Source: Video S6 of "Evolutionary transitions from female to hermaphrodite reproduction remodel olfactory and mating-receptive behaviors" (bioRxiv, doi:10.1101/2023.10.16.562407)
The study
The authors compare mating behaviour in Caenorhabditis nematodes with male/female reproduction (such as C. nigoni) and in related species with males and self-fertilising hermaphrodites (such as C. briggsae), using video, mutants, hybrids and aged animals.

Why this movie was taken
It examines the role of self-sperm. A virgin 1-day adult C. briggsae she-1 pseudofemale (temperature-sensitive mutant; XX animals raised at 25°C make eggs but no self-sperm) is paired with a wild-type C. nigoni male. Mating assays were done on E. coli OP50 lawns. Transmitted light, single view, no fluorescent marker. According to the methods, it was filmed with an iPhone on a Leica stereomicroscope. Playback is 1x; no clock or scale bar is visible in the frames supplied. The pseudofemale is 1 mm long.

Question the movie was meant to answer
How does a pseudofemale without self-sperm behave, in locomotion and at the vulva, during contact with a male?

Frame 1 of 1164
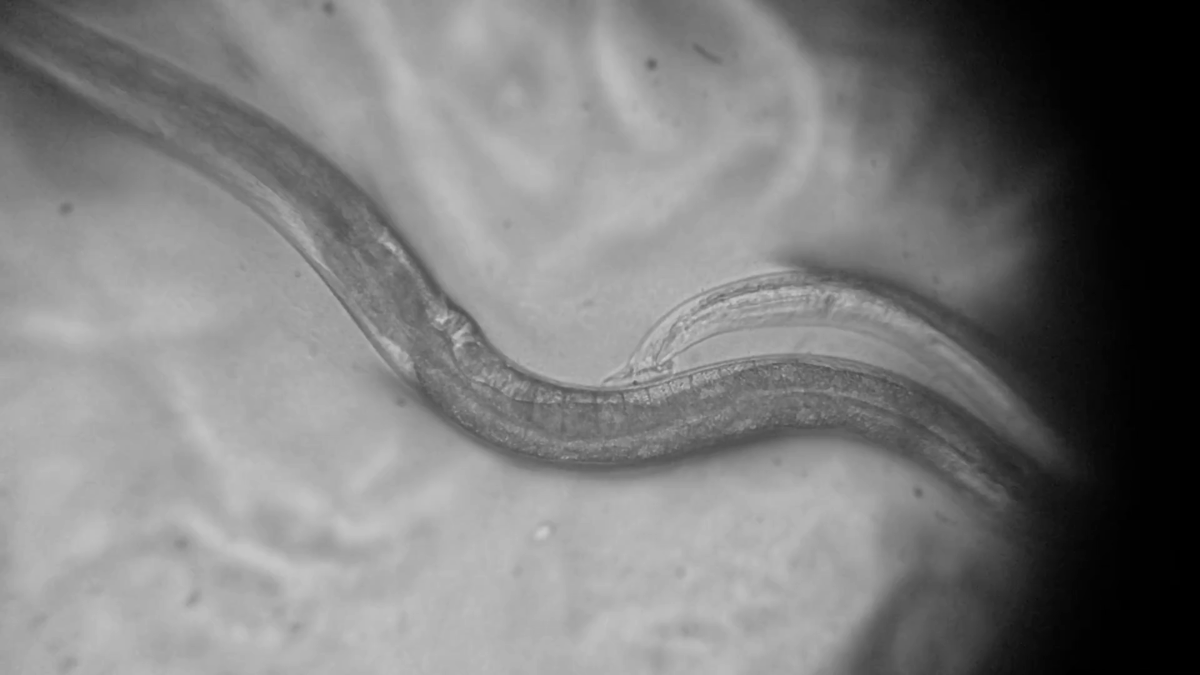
A mating encounter is under way: the male's tail is already against the pseudofemale's body, but not at her vulva. She is the broader, darker animal, and her vulva is probably the small bump with bright internal folds at mid-body. The paler, thinner male presses his tail tip to the same, ventral side, a few body widths from it, so he is probably in the scanning phase. In C. elegans, male ray neurons sense the mate's surface and guide backward scanning, the hook and other sensilla detect the vulva, and spicules are inserted before sperm transfer. The partner contributes through locomotion and through vulval muscles, which open the slit under control of neurons including HSN and VC. In other work, females of male/female species often become still near males, whereas self-fertile hermaphrodites tend to move away.

This she-1 animal is XX and makes eggs without self-sperm, so the pairing tests whether lacking sperm makes her receptive. Box-like, partitioned units beside the vulva look like stacked oocytes, and I see no clear shelled embryos, as expected without sperm. The vulva appears closed, with no spicule in it. She holds a smooth S-bend, but a single frame cannot show whether she is moving.

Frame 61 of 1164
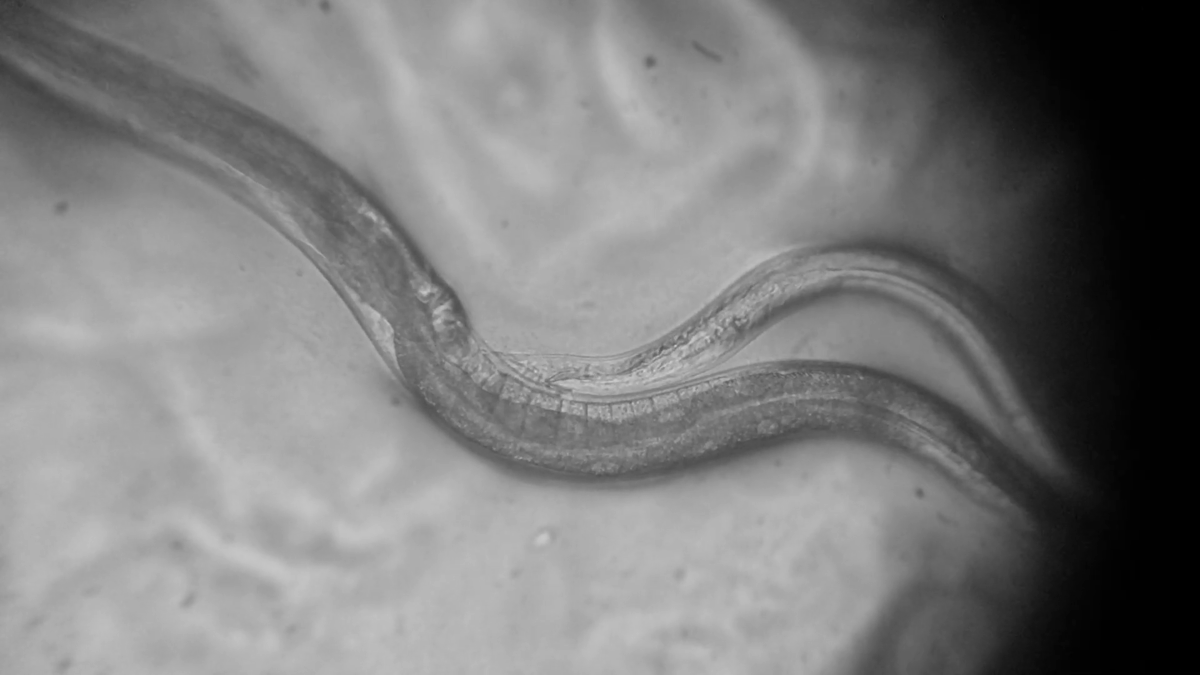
The male is backing along the pseudofemale's ventral surface toward her vulva, as expected for tail-first scanning. His tail holds nearly still at first, then advances during the second half of the interval, ending with the thin, translucent fan flattened on her cuticle just short of the vulval bump. His posterior body straightens against her while the part farther forward arches away, so ventral tail flexion probably keeps the fan in contact as his body wave drives him backward. In C. elegans, the rays sustain this backing, and vulval contact detected by the hook and other sensilla makes the male stop.

The pseudofemale also moves during his surge. Her vulva, oocyte stack and gut all slide lengthwise by about a third of a body width, in the direction his tail is travelling, and the slide has nearly stopped by the end. Because every visible part of her glides along the same S-shaped track while the lawn stays put, this looks like a brief crawl that carries the vulva ahead of his tail, although a push from him could contribute. She does not break away, and it is too early to call her still.

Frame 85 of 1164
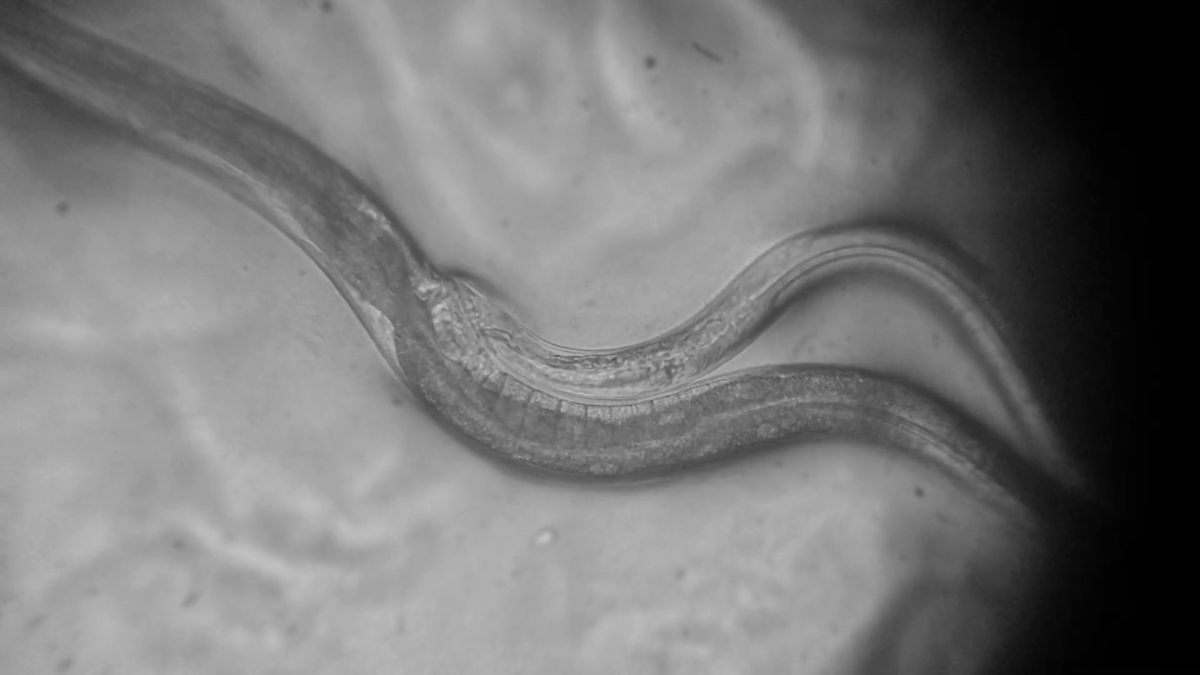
The male backs onto the pseudofemale's vulva, moving from searching her surface to contact where he could begin copulation. His tail creeps along her ventral side at first, then moves faster in the second half of the interval until the fan covers the bright-folded bump. The granular contents of his posterior body, probably gonad, shift toward her vulva along with the tail, so his whole posterior slides backward rather than only the tail bending. In C. elegans, the hook and postcloacal sensilla detect the vulva, halt backing and trigger spicule thrusts at 7–11 per second (PMC3499252). A dark-edged loop inside his tail, probably the base of the spicules, lies along his own body axis and well short of her vulva, so the spicules are probably still retracted.

The pseudofemale's brief slide has ended: she keeps her S-bend and barely shifts as he arrives. Her stillness therefore begins about when his tail reaches the vulva, though this stretch is short. His tail now overlaps her vulva, which still shows its stacked bright folds, and I see no insertion or sperm transfer.

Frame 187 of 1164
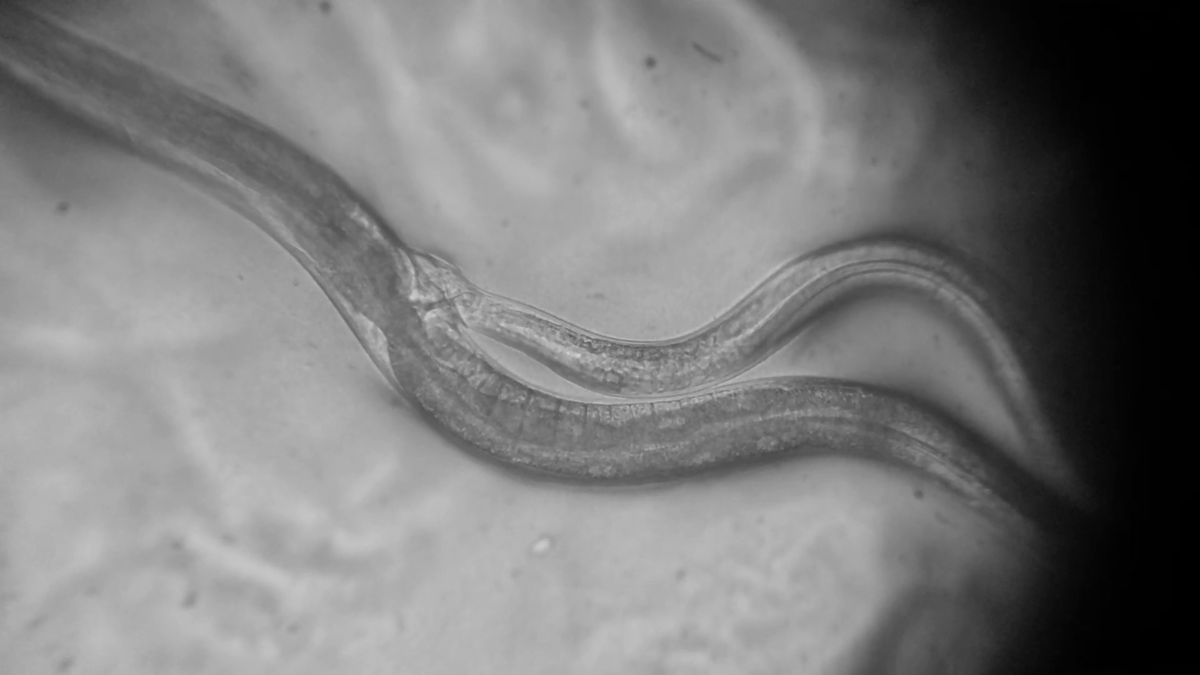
The pseudofemale's vulva probably opens and the male inserts his spicules. After his tail settles, the stacked bright folds of her vulva rearrange around mid-interval into two bright lips with a gap between them. The dark-edged loop in his tail then swings and moves toward that gap, and a thin dark shaft extends from it through the gap into her body. The shaft reaches inside her within about 20 frames and then stays as a straight rod between the lips. This is how hardened spicules entering the vulval canal should look. Contraction of her vulval muscles could part the lips, but his pressing tail overlaps them, so I cannot separate her opening from his force.

As the rod goes in, the body just in front of his fan lifts away from her and opens a narrow gap, so his tail meets the vulva at a steeper angle. In C. elegans, males adopt an arched posture during vulval thrusting that persists through insertion and sperm transfer (PMC3499252). I see no ejaculate in her yet. She keeps her S-bend throughout, with only a slight shift and no travelling wave, so she is quiet at the moment of penetration.

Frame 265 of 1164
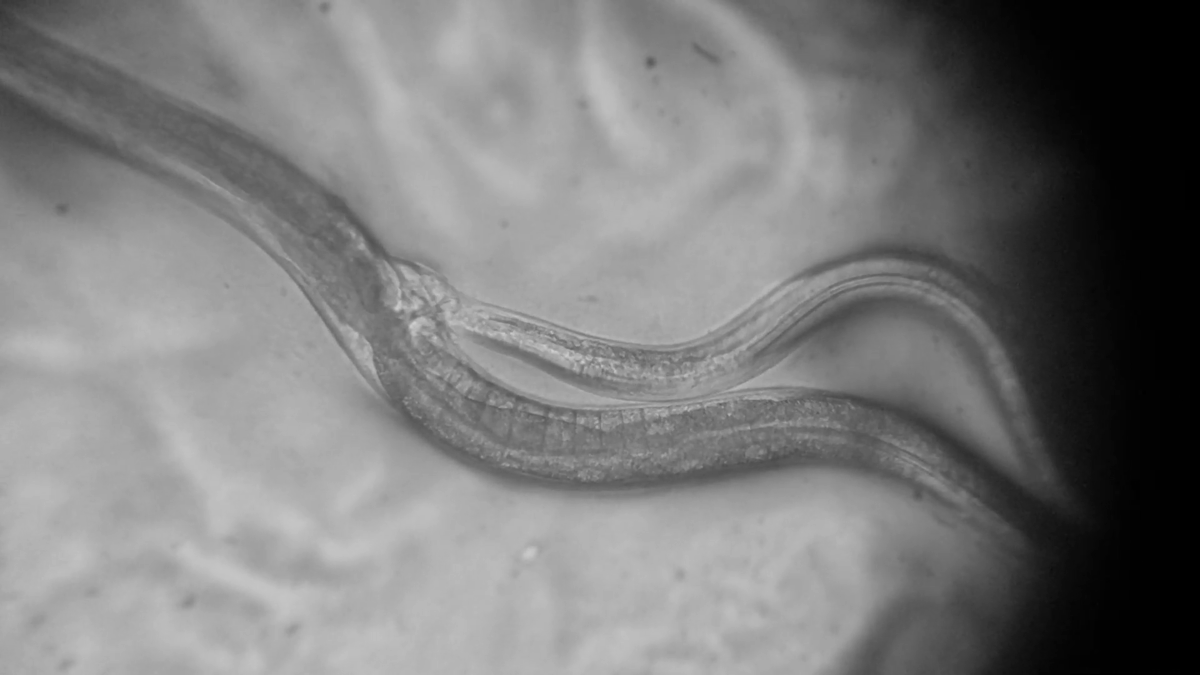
The male holds his spicules in the pseudofemale's vulva for the whole interval. The straight dark rod stays between her two vulval lips, his fan stays at the same site, and the arch farther forward sends no new backing wave along him. His posterior body keeps its steep approach with the gap beneath it. No repeated thrusting of the rod is visible, so he has probably passed from prodding to a tonic hold. In C. elegans, sperm do not leave the seminal vesicle until about 14 seconds after such insertion (PMC1564418), so a quiet wait is expected here, and I see no ejaculate in her.

The pseudofemale also keeps her S-bend. Both animals shift together late in the interval, and because marks on the lawn move the same way, most of this is plate or camera movement rather than crawling. She has therefore not tried to escape despite penetration, which fits receptivity without self-sperm.

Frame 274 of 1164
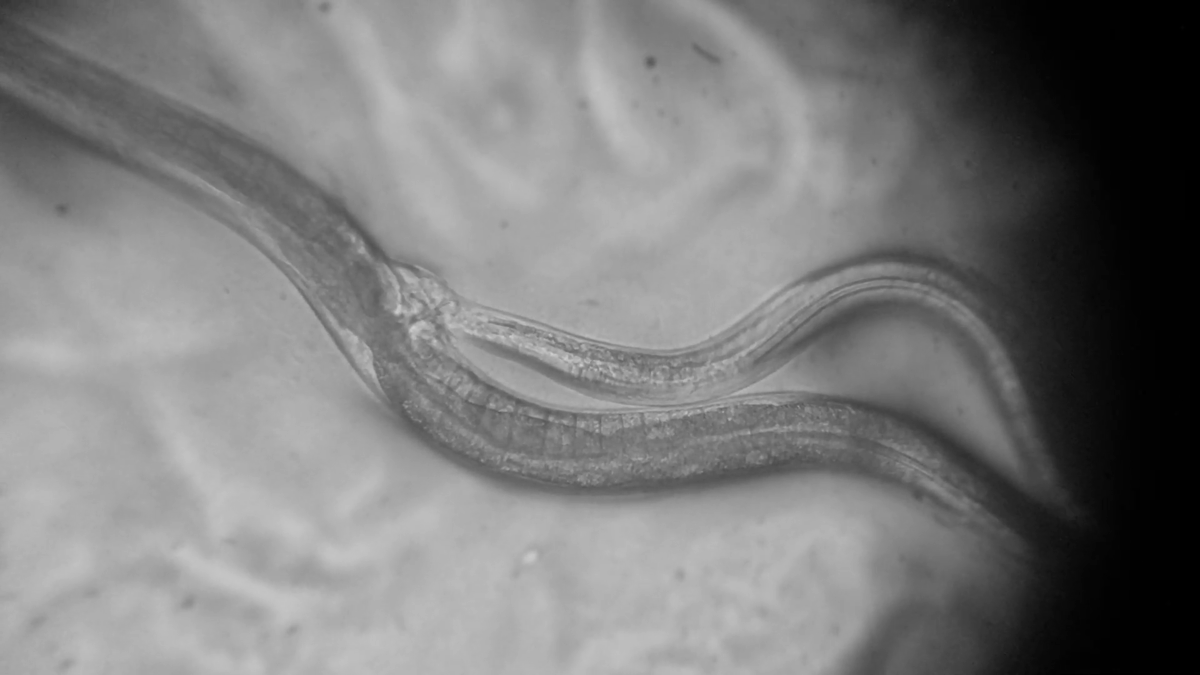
Neither animal visibly changes over these nine frames. The male stays tail-first on the pseudofemale's vulva with the dark rod still between its lips, and she keeps her S-bend without starting an escape wave. The granular contents of his posterior body also stay put, so there is no sign of gonad contents streaming toward the cloaca, as sperm transfer might show.

The interval is probably only a fraction of a second, so it adds little to the case for her receptivity. It is consistent with a sustained hold of inserted spicules before ejaculation.

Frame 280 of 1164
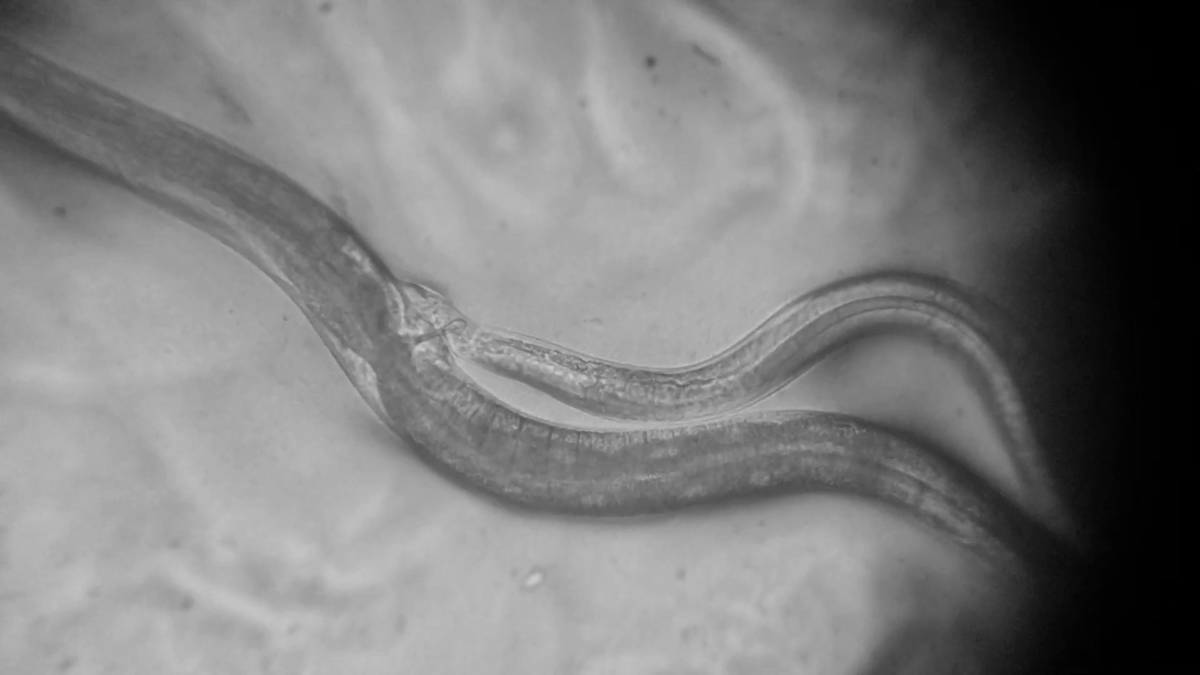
The male continues to hold his spicules in the pseudofemale's vulva, and neither animal changes posture. Both shift together by a small amount along with a bright mark on the lawn, so the plate or camera moved and she did not crawl. She still starts no escape wave during vulval contact, though this stretch is probably only a fraction of a second.

The jolt blurs the view and shifts the focus early in the interval, so the altered texture of his gonad and gut and her blurrier oocyte boundaries are not physiological. At the new focus the inserted rod is sharper: it runs straight between her vulval lips and curves into a hook-like base inside his tail, while another dark line crosses it. It was in the same place before the jolt, so the sharper view is not a new thrust. I see no sperm moving.

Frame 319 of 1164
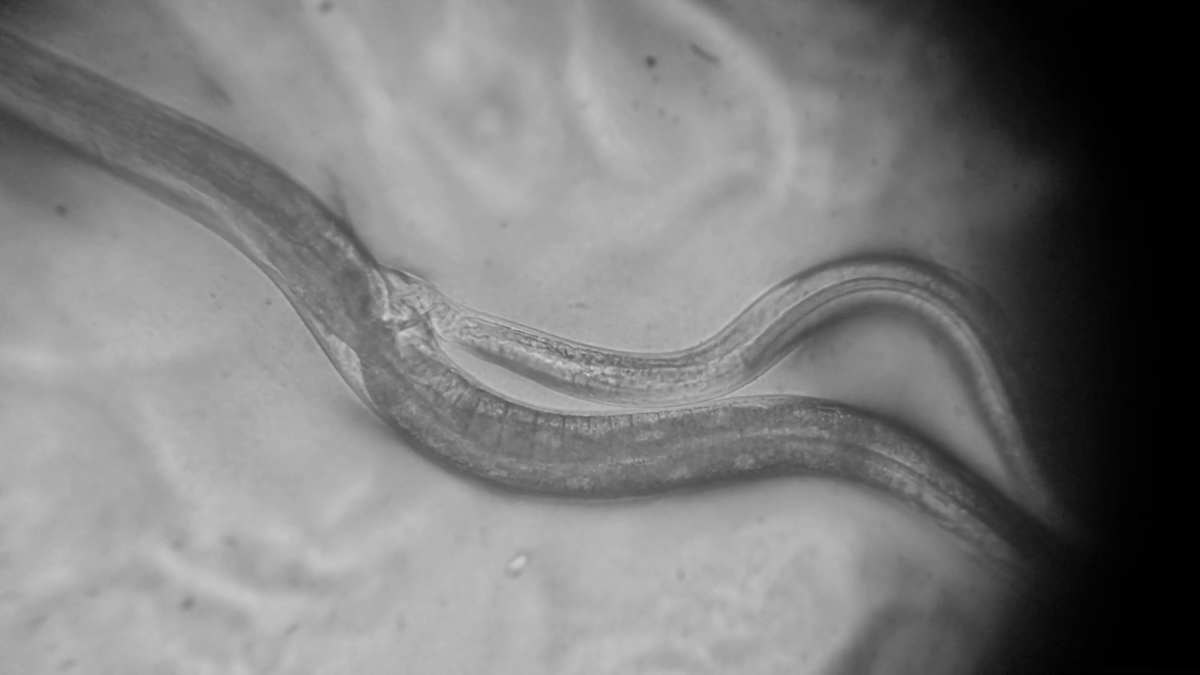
The male keeps his spicules in the pseudofemale's vulva, and neither animal changes posture. Both drift by nearly the same amount as marks on the lawn, so this is plate movement, and she still starts no escape wave. The granular tissue and the darker tissue farther forward keep their positions in his body, giving no sign of contents moving toward the cloaca.

Slightly different focus makes the closely spaced partitions in her body just beyond the vulva easier to see, supporting the earlier reading of compressed, stacked oocytes. In C. elegans, sperm release major sperm protein, which triggers oocyte maturation and ovulation; without it, oocytes arrest and pile up. Her stack is therefore what a lack of self-sperm would probably produce. The rod is a little less crisp but stays between her vulval lips, so the hold continues without visible ejaculation.

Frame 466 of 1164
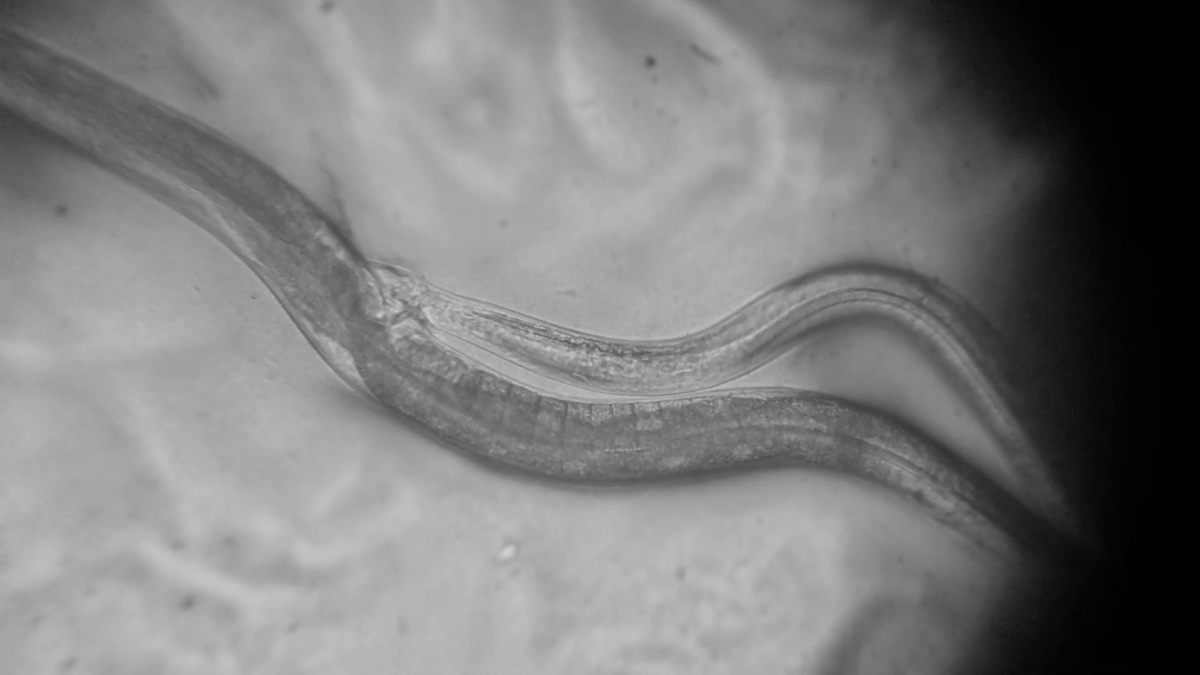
The male keeps his spicules in the pseudofemale's vulva while both animals begin to change shape around it. The fan stays on the same site and the rod stays between her vulval lips, but late in the interval his forward arch sinks modestly toward her, and the gap beneath his posterior body narrows. No body wave slides the tail away, so this is not a return to scanning; a change of muscle tone along his body is probable.

The pseudofemale is quiet but no longer fixed. Measured against the lawn, her body beside the vulva holds position early on, then begins to straighten slowly, with her dorsal edge moving about a fifth of a body width by the end. This is far slower than a crawling wave and does not break contact, so it fits continued tolerance rather than escape. Her stacked oocyte-like units remain in place along her body, and no ejaculate is visible inside her.

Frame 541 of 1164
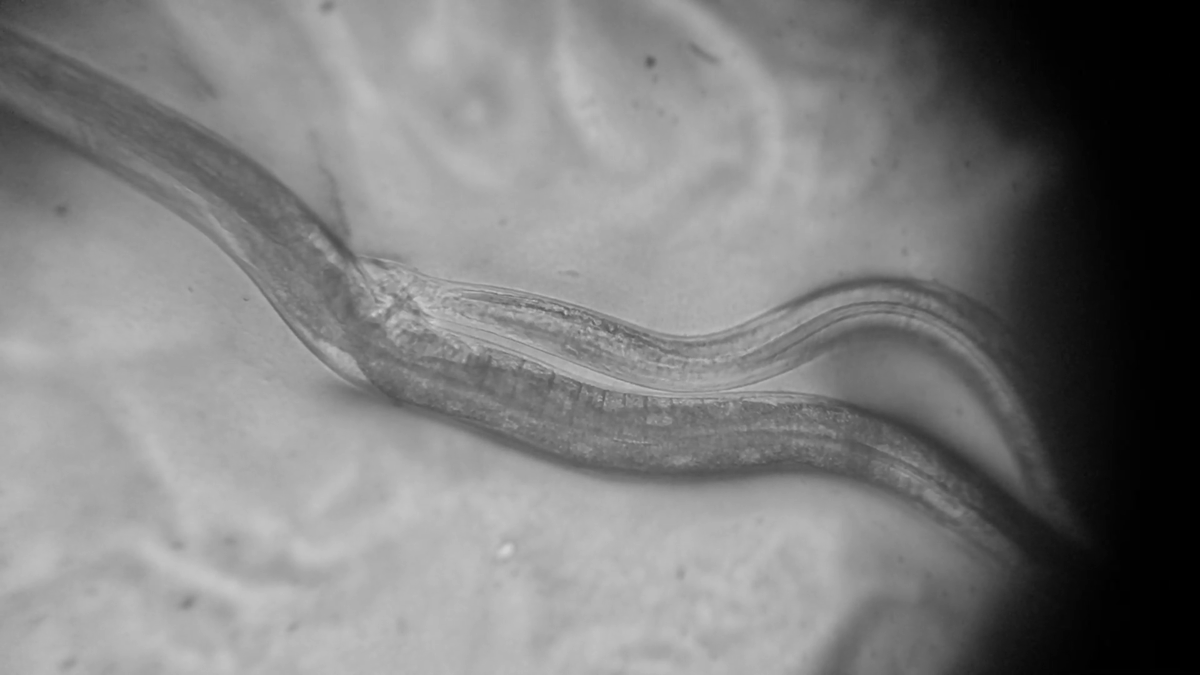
The pseudofemale's slow bend speeds up while the male keeps his grip. She straightens just beyond the vulva, on the side with the stacked oocytes, so her curve there shifts away from it and the body bends more sharply opposite his tail. Her dorsal edge moves roughly a quarter to a third of a body width relative to the lawn, faster toward the end. The lawn stays nearly put, so this is her body and not plate movement.

The male's bends shift the same way, from his tail toward his head, the direction that drives backing in nematodes, and his tail and her vulva move together a small fraction of a body width. He may therefore be pushing her, or she may be making a slow bend of her own that carries him along. Either way she does not break contact, which still fits tolerance without self-sperm. The inserted rod remains between her vulval lips, and no pale mass is yet visible inside her.

